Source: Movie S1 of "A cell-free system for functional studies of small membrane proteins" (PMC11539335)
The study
The authors combine a purified E. coli transcription-translation mix (PURE system) with lipid sponge droplets, micrometre-sized droplets made of the galactolipid GOA and the detergent IGEPAL and filled with a dense bilayer network. They test whether this can be used to make and study small membrane proteins in vitro.

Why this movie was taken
It is the time-lapse for the MgrB reaction. MgrB is a 47-amino-acid E. coli membrane protein, here with mNeonGreen fused to its N terminus. There are no living cells: a 3 µl reaction containing DNA template and droplets was sealed under a cover glass and held at 37 °C on an inverted fluorescence microscope (40× objective). Single panel, merged transmitted light (grey) and GFP-channel fluorescence (green, mNeonGreen). The printed clock runs from 00:00 to 02:00; its units are not labelled but are probably hours:minutes. There is no scale bar in the frames shown.

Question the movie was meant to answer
Does green fluorescence change during the reaction, when, and where in the field is it found?

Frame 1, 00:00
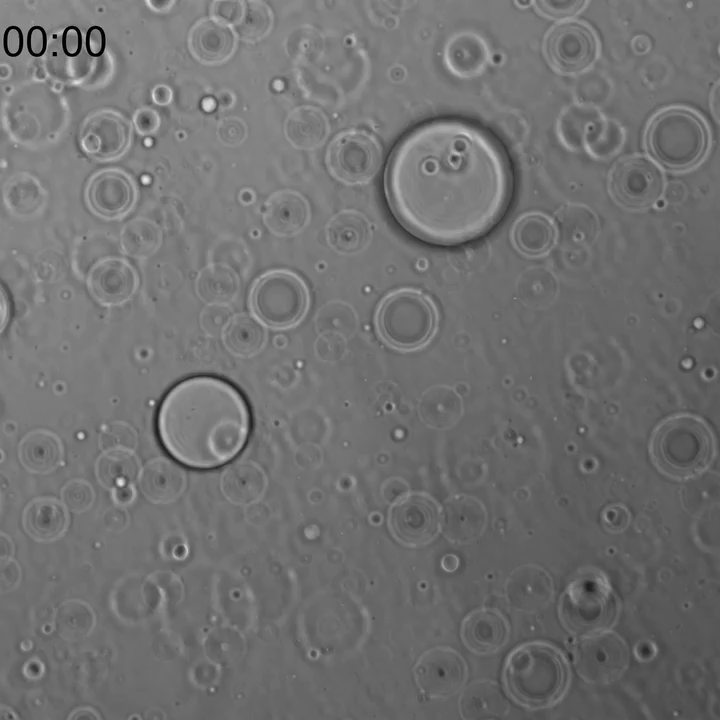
This is a membrane-protein synthesis reaction without cells: purified *E. coli* ribosomes, translation factors and tRNAs, plus an RNA polymerase (T7 in standard PURE mixes), read the DNA template and make mNeonGreen-MgrB in the aqueous phase. In *E. coli*, MgrB is a single-pass inner-membrane protein that restrains the sensor kinase PhoQ. Here there is no Sec translocon or YidC unless added, so its hydrophobic helix must find lipid unaided or risk aggregating. The sponge droplets offer that lipid as a dense GOA bilayer network threaded with water channels, which can take up membrane proteins throughout their volume, not just at the surface. The experiment asks whether newly made protein gathers there.

At the start, the reaction has produced no detectable mature mNeonGreen: neither droplets nor surrounding solution show signal above the grey transmitted-light image. That is expected, since transcription, translation, folding and chromophore maturation must all come first. The droplets are already formed, round as liquid bodies under surface tension should be, and very mixed in size. Two large ones contain or overlie smaller bodies, possibly trapped aqueous pockets or smaller droplets. The many faint ringed outlines are probably droplets lying above or below focus, so weak contrast need not mean less lipid.

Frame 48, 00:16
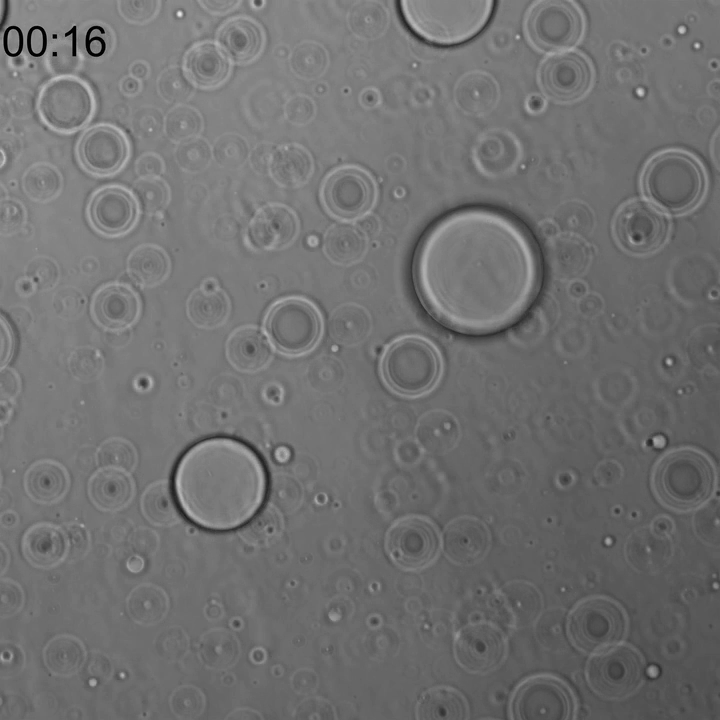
The reaction is still in its dark phase. After about 16 minutes (if the clock is hours:minutes), neither the droplets nor the solution shows detectable mNeonGreen. Synthesis may well be running unseen: a fusion of nearly 300 residues probably takes minutes per chain in a PURE mix, and mNeonGreen must then fold and oxidise its chromophore. Low yield below the display threshold is equally possible, and immature protein could already be in lipid without showing.

The droplets themselves look stable. Followed individually, the large bodies keep their diameters, with no clear fusion or swelling, while most of the population drifts the same way at differing rates, probably carried by slow flow in the sealed chamber. The small body within the lower large droplet's outline soon left it, and others later crossed that outline, so overlap at another depth now seems likelier there than a trapped pocket. The upper droplet differs: it carries its small bodies along as it drifts, and they dwindle in place to specks by about 00:06–00:12. They were therefore probably held in or on it, as water pockets draining away or small droplets being absorbed, although a slow change of focus would look similar.

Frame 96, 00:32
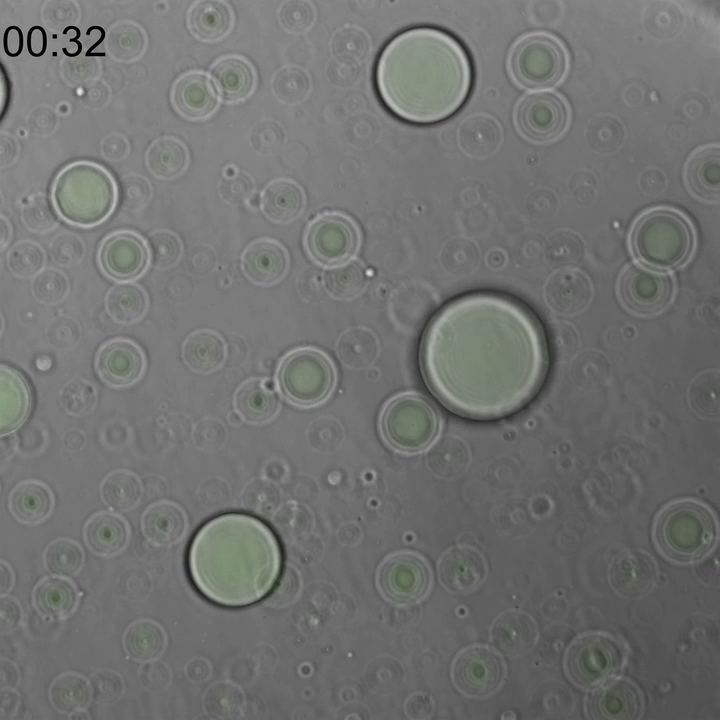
The reaction has left its dark phase: mature mNeonGreen is now accumulating, and it gathers in the sponge droplets. The first trace appears in a large droplet near 00:20, many droplets are clearly fluorescent by 00:24, and the signal climbs steadily to 00:32 while the surrounding solution stays at background. Signal spans the interiors of the large droplets without a bright rim, as expected if mNeonGreen-MgrB enters the bilayer network throughout the volume. It is probably drawn in by MgrB's hydrophobic helix, although the fluorescence cannot prove correct insertion, exclude affinity of mNeonGreen itself, or show where translation occurs. Weaker signal in small or defocused droplets probably reflects shorter light paths and blur more than lower concentration.

The droplets also remain fluid. Between 00:20 and 00:24, two neighbouring droplets were replaced by one larger droplet midway between them, most simply by coalescence. The other large droplets kept their sizes as they drifted, so their brightening reflects protein accumulation rather than growth.

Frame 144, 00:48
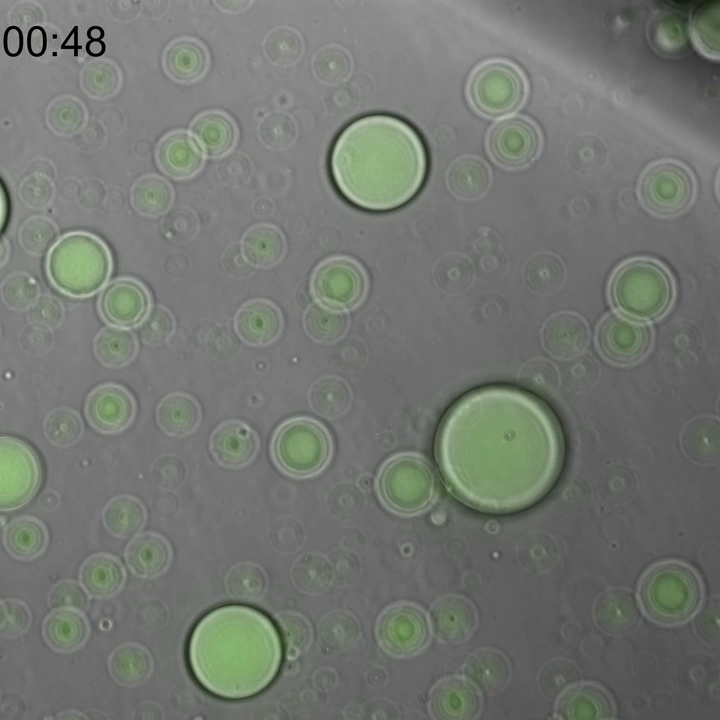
The reaction is still producing mature mNeonGreen-MgrB, and the sponge droplets keep collecting it. Their fluorescence climbs at every step, rising about two- to threefold from 00:32 to 00:48 with no plateau, while the open solution stays at background. Many small or defocused droplets are now clearly labelled. Most of this rise probably reflects ongoing synthesis, since mNeonGreen matures about three times faster than monomeric EGFP [PMC5771595], though the movie cannot separate the two steps.

The largest droplet is no brighter at its centre than the next-largest and dimmer than another of that size, despite its probably longer light path. Protein supply may limit filling, since a bigger droplet has less surface per volume. But two droplets of equal size differ by about a third, so focus and illumination across the field could matter as much as size.

Followed droplets keep their diameters, and touching or overlapping neighbours remain separate, so accumulation has not visibly changed droplet size. The population drifts away from a boundary, possibly the liquid's edge, that is advancing into view, suggesting bulk flow in the chamber.

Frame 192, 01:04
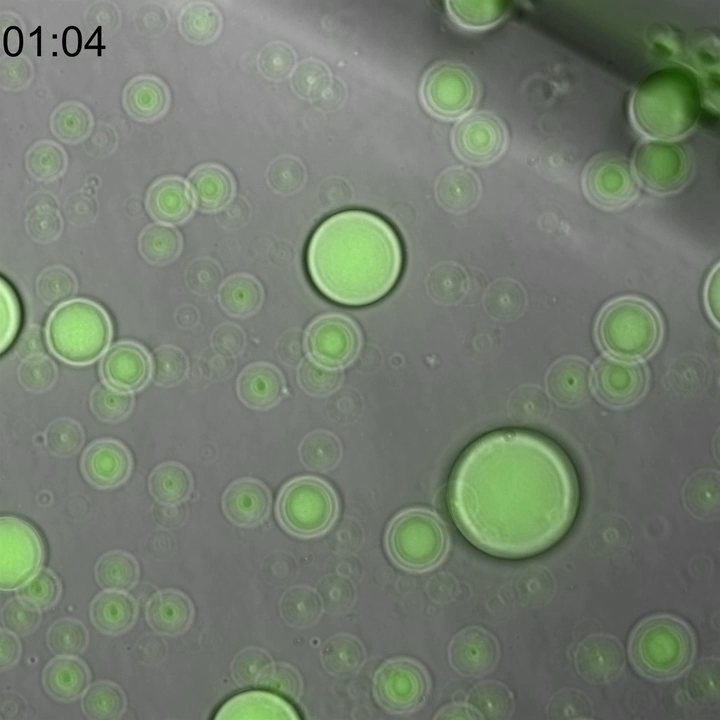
The reaction is still yielding mature mNeonGreen-MgrB an hour in, so template, energy supply and ribosomes have probably not yet run out. Droplet fluorescence rises by a further 70–90% in the large droplets with no plateau, while the solution stays near background: the lipid phase still takes up the fluorescent product without visible saturation.

Within each large droplet the signal is highest at the centre and falls smoothly toward the rim, closely following the light path through an evenly filled sphere. A coat on the surface alone would look brightest at the edge. mNeonGreen-MgrB therefore occupies the whole bilayer network, probably because it spreads through the connected bilayers faster than it arrives. The largest droplet, level with the next-largest at 00:48, is now about a tenth dimmer at its centre. Uptake limited by droplet surface could contribute, but position in the field could too.

Followed droplets keep their diameters. The largest and its former touching neighbour now show a small gap, so they had not stuck firmly. Fluorescent droplets are crowding at the advancing boundary, probably gathered by flow or the liquid's edge rather than made there.

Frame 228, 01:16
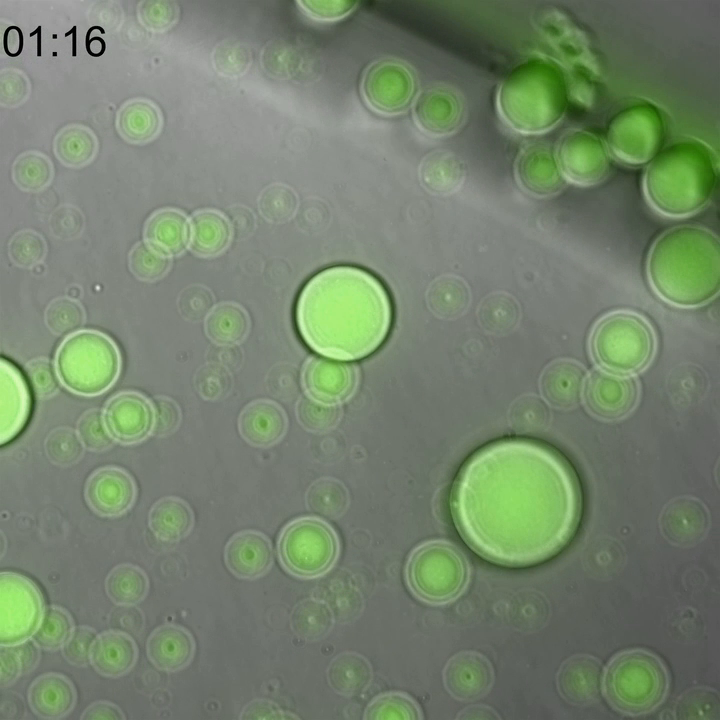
The reaction is still producing mature mNeonGreen-MgrB at an undiminished pace. Over these 12 minutes, droplets not yet near the top of the display range gain about a third, as fast per minute as earlier in the hour, without changing diameter. A rise this long and steady points to continued synthesis rather than late chromophore maturation alone. The next-largest droplet's centre has now reached the brightest level the merged image can show, so its further gain will be hidden. Until then the largest droplet stayed about a tenth dimmer. A faint haze, less than a tenth of droplet signal, tints the solution and is strongest beside droplets, so it is probably mostly their out-of-focus light.

Along the advancing boundary, droplets slide past the edge and pack into a row, while those farther inside mostly drift in other directions. This sheared, turning flow supports gathering rather than local production there. A large droplet moving into the boundary's shadow looks darker as it goes, so dark droplets there probably sit under less transmitted light rather than losing protein.

A smaller droplet slips partly across the outline of the next-largest, yet both outlines persist, so they probably overlap at different depths without fusing.

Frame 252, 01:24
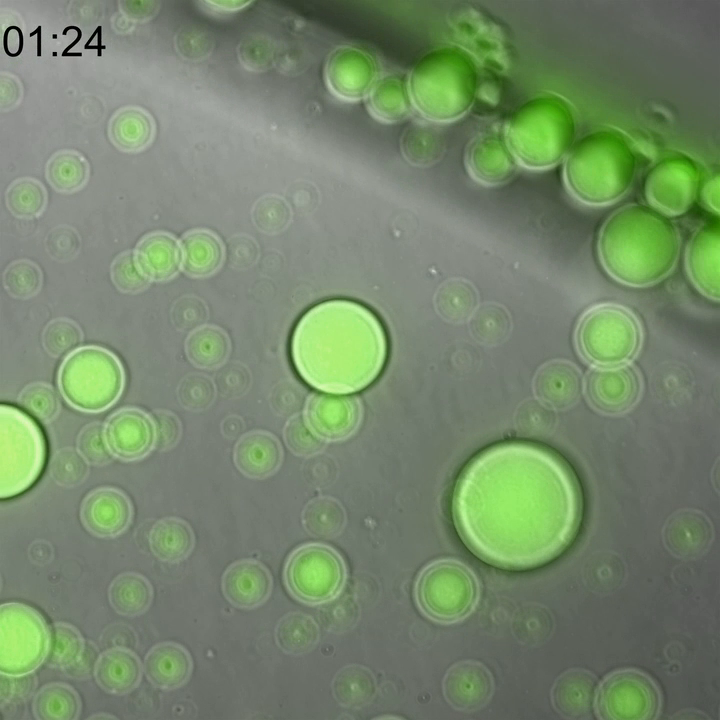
The reaction keeps adding mature mNeonGreen-MgrB. Over these eight minutes, droplets still below the display ceiling brighten by roughly 10–15%, the largest among them, and only those already at the ceiling seem to stand still. Because the next-largest droplet is at that ceiling, its brightness can no longer be compared with the largest one's. The solution carries only the faint haze that is strongest beside droplets.

The protein-loaded lipid phase remains fluid enough to fuse. Between about 01:16 and 01:18, two touching droplets in the boundary row are replaced by a single rounded, larger one, which then keeps its shape. Its diameter roughly matches their combined volume, supporting coalescence. Crowding probably helped by pressing them together and draining the water film between them. Contact alone is not enough, since other neighbours in the row stay separate. Fusion pools lipid and protein already made, so the larger fluorescent body is not evidence of faster synthesis there.

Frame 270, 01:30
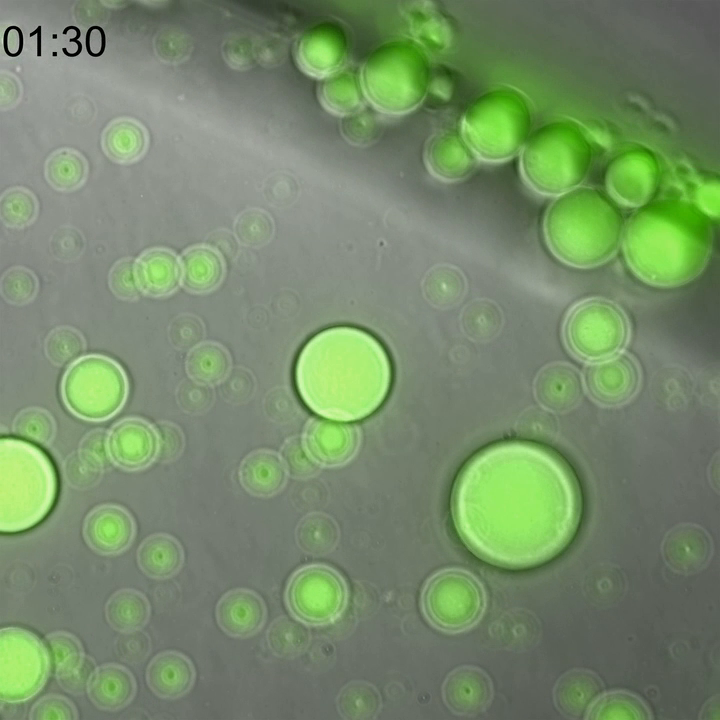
The reaction is still gaining mNeonGreen-MgrB, though the brightest droplets can no longer show it. Over these six minutes, droplets below the display ceiling brighten by about 7–10%, close to the earlier pace. The largest droplet now reaches the ceiling too, after rising steadily until then. Output therefore continues, as expected for PURE reactions, which typically stay active for a few hours [PMC11744927]. The faint haze in the solution is about a tenth of droplet signal and strongest near droplets. Out-of-focus light probably explains most of it, though a little soluble product is possible.

The lipid phase fuses again in the boundary row. Between 01:26 and 01:28, a small droplet pressed against a large one disappears, and the large one becomes visibly bigger and round. It looks about as big as the two combined, although the field edge partly cut off both before fusion. The bright body now at the edge is a later arrival. Large droplets elsewhere keep their diameters, and the overlapping pair beside the next-largest drifts together without merging, so crowding at the boundary probably favours fusion.

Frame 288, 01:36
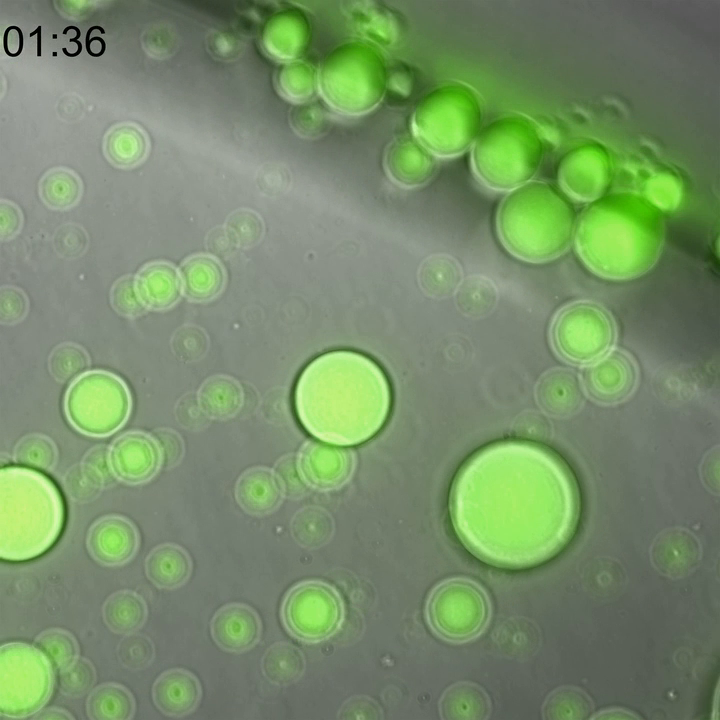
The reaction has not reached a plateau. Over these six minutes, smaller droplets still within the display range gain another 5–9% of mNeonGreen signal, only slightly slower than before. The large droplets are held at the brightest level the merged image can show, so they appear steady; they only turn paler, although the surroundings of the next-largest stay equally lit. They are probably still filling, and no droplet visibly loses protein.

The sponge droplets in the boundary row do not fuse this time. They travel along the edge almost as one raft, keeping their partners and diameters, and the droplet formed by the recent fusion stays round beside two touching neighbours. Crowding therefore makes fusion possible but not prompt: a thin water film, perhaps stabilised by IGEPAL, probably still separates most pairs.

Away from the edge, most droplets drift in another direction, while the largest hardly moves. It may be touching the glass, or sitting at the quiet centre of the turning flow.

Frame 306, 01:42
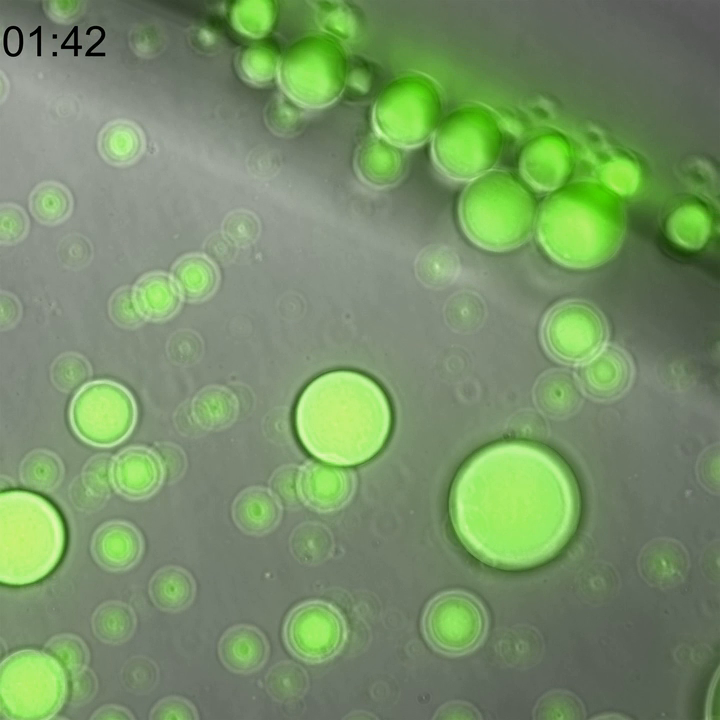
The reaction goes on adding mNeonGreen-MgrB but has begun to slow. Droplets within the display range gain about 5% over these six minutes, a lower rate than around 01:30. The paler look spreading through the large droplets is probably extra signal shown past the display's ceiling, since the grey around the next-largest does not brighten. Why production slows cannot be read from this movie; dwindling energy or precursors is one possibility. Those large droplets can no longer be compared for protein load.

The droplets do not fuse. The boundary row slides along the edge with its partners unchanged, and the next-largest droplet drifts with its overlapping neighbour still distinct. Between the row and the largest droplet, two faint neighbours that had been touching or overlapping at different depths move apart, so they had not adhered. Small droplets just beside the largest one also barely move, which favours slow local flow over sticking to the glass, without excluding it.

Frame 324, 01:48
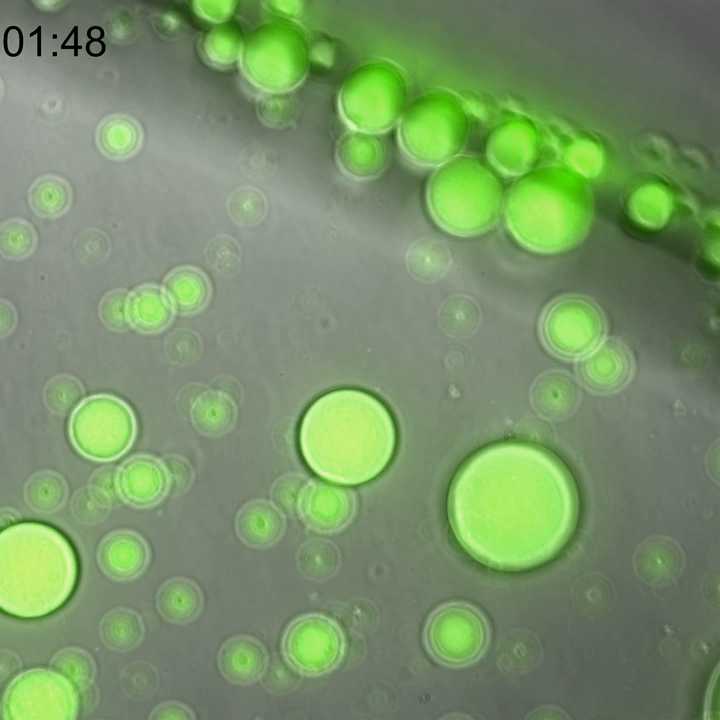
The reaction is still adding mNeonGreen-MgrB, slowly. Over another six minutes, droplets within the display range gain about 4–5%, while the large ones remain at the display ceiling and none visibly loses signal. Their diameters stay the same. The faint haze in the solution stays far weaker than the droplets and is strongest beside them. Retention for this long suits a protein anchored by a hydrophobic helix, though aggregates trapped in the bilayer network would look the same. The deeper tone on the boundary-facing sides of the row's droplets tracks the shadow, so it need not mean protein is polarised there.

No droplets visibly fuse. The boundary row slides on as a raft, its touching neighbours intact, and the next-largest droplet still travels with its overlapping partner. In a faint cluster beside that droplet, the outlines change places without merging, so those droplets most likely lie at different depths and ride different flow layers. Droplets beyond the largest one toward the row also barely move, which again favours a quiet zone in the flow over adhesion to the glass.

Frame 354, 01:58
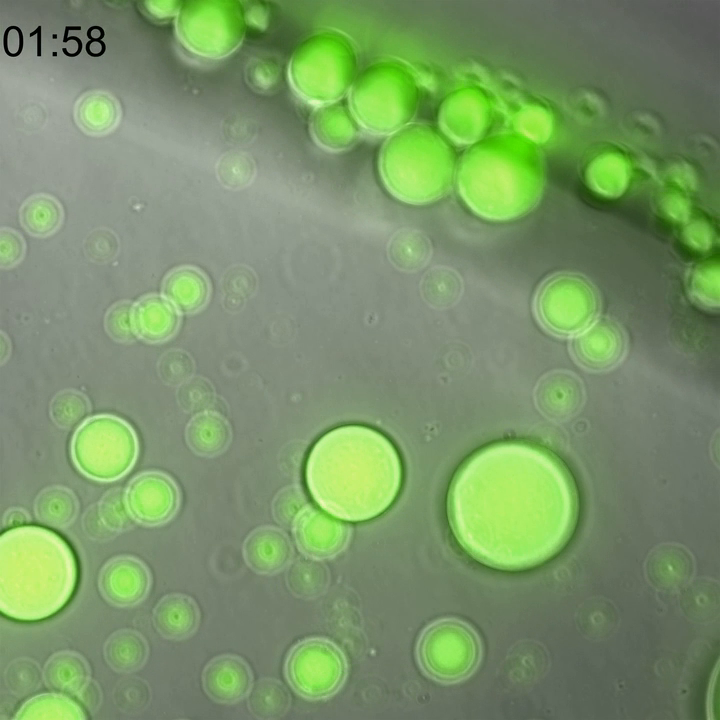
The reaction is winding down but has not stopped. Over these ten minutes, droplets within the display range gain only about 6% more mNeonGreen, roughly half the rate seen around 01:30, and keep their diameters. The large droplets remain at the display ceiling, so their similar brightness says nothing about whether mNeonGreen-MgrB passes between them. The solution keeps only a faint haze, roughly a tenth of droplet signal. It is strongest beside droplets, so it is probably mostly their light.

No fusion is visible. The next-largest droplet outpaces its overlapping partner and covers more of it, with both outlines intact, which strengthens the case that they lie at different depths. The boundary row slides on with its main pairs unchanged. Between row and largest droplet, a touching pair moves toward the edge while a fainter neighbour hardly moves, so the quiet zone around the largest droplet probably ends there. That favours flow over adhesion to glass, without excluding it.

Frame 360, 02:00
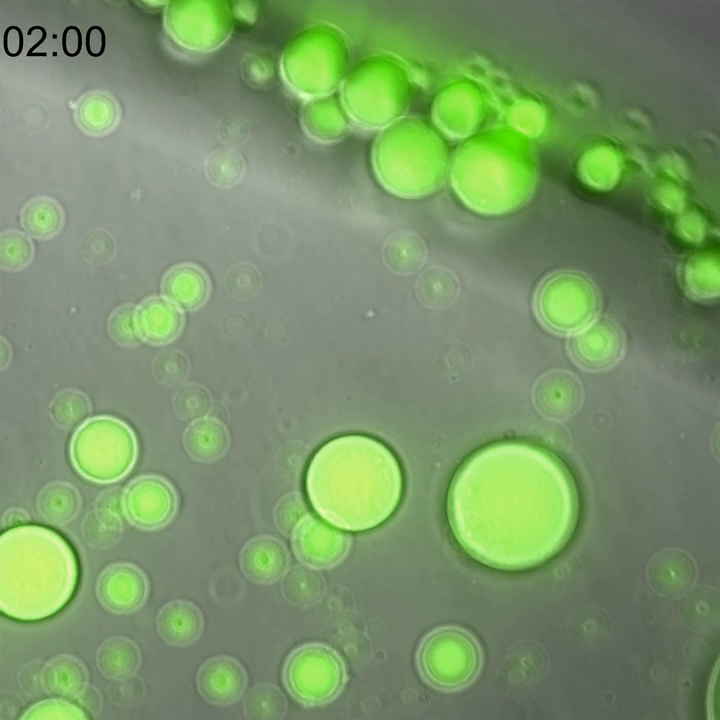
The reaction ends close to a plateau. Over these last two minutes the droplets within the display range show no clear gain or loss of mNeonGreen, the solution keeps only its faint haze, and no droplets fuse. The boundary row slides on with its pairs intact, the largest droplet stays put, and the next-largest and its overlapping partner now drift almost together.

Taken as a whole, the reaction made detectable mNeonGreen-MgrB from about 00:20, accumulated it at a nearly steady pace until about 01:36, then slowed to roughly half that rate, with smaller droplets still gaining into the last ten minutes. The lipid phase held nearly all the visible product, filling droplets through their volume. That fits a hydrophobic helix partitioning into the GOA bilayers without cellular insertion machinery. Whether protein moves between droplets stays open, because the large ones reached the display ceiling between about 01:12 and 01:30. Fluorescence shows that the tag folded and where it sits. It does not show MgrB's orientation or activity, and without a soluble mNeonGreen control here, the helix's role remains inferred.

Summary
Purified *E. coli* translation machinery makes mNeonGreen-MgrB from DNA without cells, while sponge droplets offer bilayers for MgrB's hydrophobic helix. No mature product was detectable at 00:00 or 00:16, when synthesis, folding and chromophore maturation could have been under way unseen. Signal first appeared in a large droplet near 00:20 and was clear in many by 00:24. It then rose at a nearly steady pace to about 01:36, filling droplets through their volume, and slowed to roughly half that rate by the last ten minutes.

The large droplets only seem to level off: they reached the brightest level the merged image can show between about 01:12 and 01:30. Smaller droplets still within range gained roughly a third to a half or more between 01:24 and 02:00, so production outlasted the apparent plateau. PURE reactions typically stay active for a few hours [PMC11744927]. Followed droplets mostly kept their diameters, but pairs apparently coalesced at about 00:22–00:24, 01:16–01:18 and 01:26–01:28. Flow probably gathered droplets at the boundary. The protein stayed with the lipid to the end.

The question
Yes: mNeonGreen fluorescence rises, and it sits in the sponge droplets. It is absent at 00:00 and 00:16, first visible near 00:20, clear in many droplets by 00:24, and two to three times stronger at 00:48 than at 00:32. It keeps climbing through 01:36, then more slowly, with no clear gain in the last two minutes. The solution gains only a faint haze, about a tenth of droplet signal and strongest beside droplets, so probably mostly their out-of-focus light; a little soluble product is possible. The movie answers change, onset and location clearly, but the end of accumulation only partly, because bright droplets exceed the display range. It does not show MgrB insertion, orientation or activity, or whether mNeonGreen alone would also partition.

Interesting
1. The largest droplet is no brighter than the next-largest at 00:48 and about a tenth dimmer at 01:04, despite its probably longer light path. Supply through limited surface could explain this, but two droplets of equal size differ by a third at 00:48, so focus or uneven illumination could too. After about 01:12 the display hides the comparison. Confidence: low. Test: confocal intensity against diameter, and mixing of loaded with empty droplets.

2. Droplets rarely fuse despite long contact, and two of the three apparent fusions occurred in the crowded boundary row. A surfactant-stabilised water film might resist merging until compression drains it. Confidence: moderate that fusion occurred, low on cause. Test: press droplet pairs together with micropipettes while varying IGEPAL and protein load.

3. Across the large droplets, signal falls from centre to rim as it would in an evenly filled sphere, not a coated one. Protein may diffuse through the connected bilayers faster than it arrives, or be made inside. Confidence: moderate for volume filling, low on how. Test: confocal FRAP, labelled ribosomes, and soluble mNeonGreen as control.

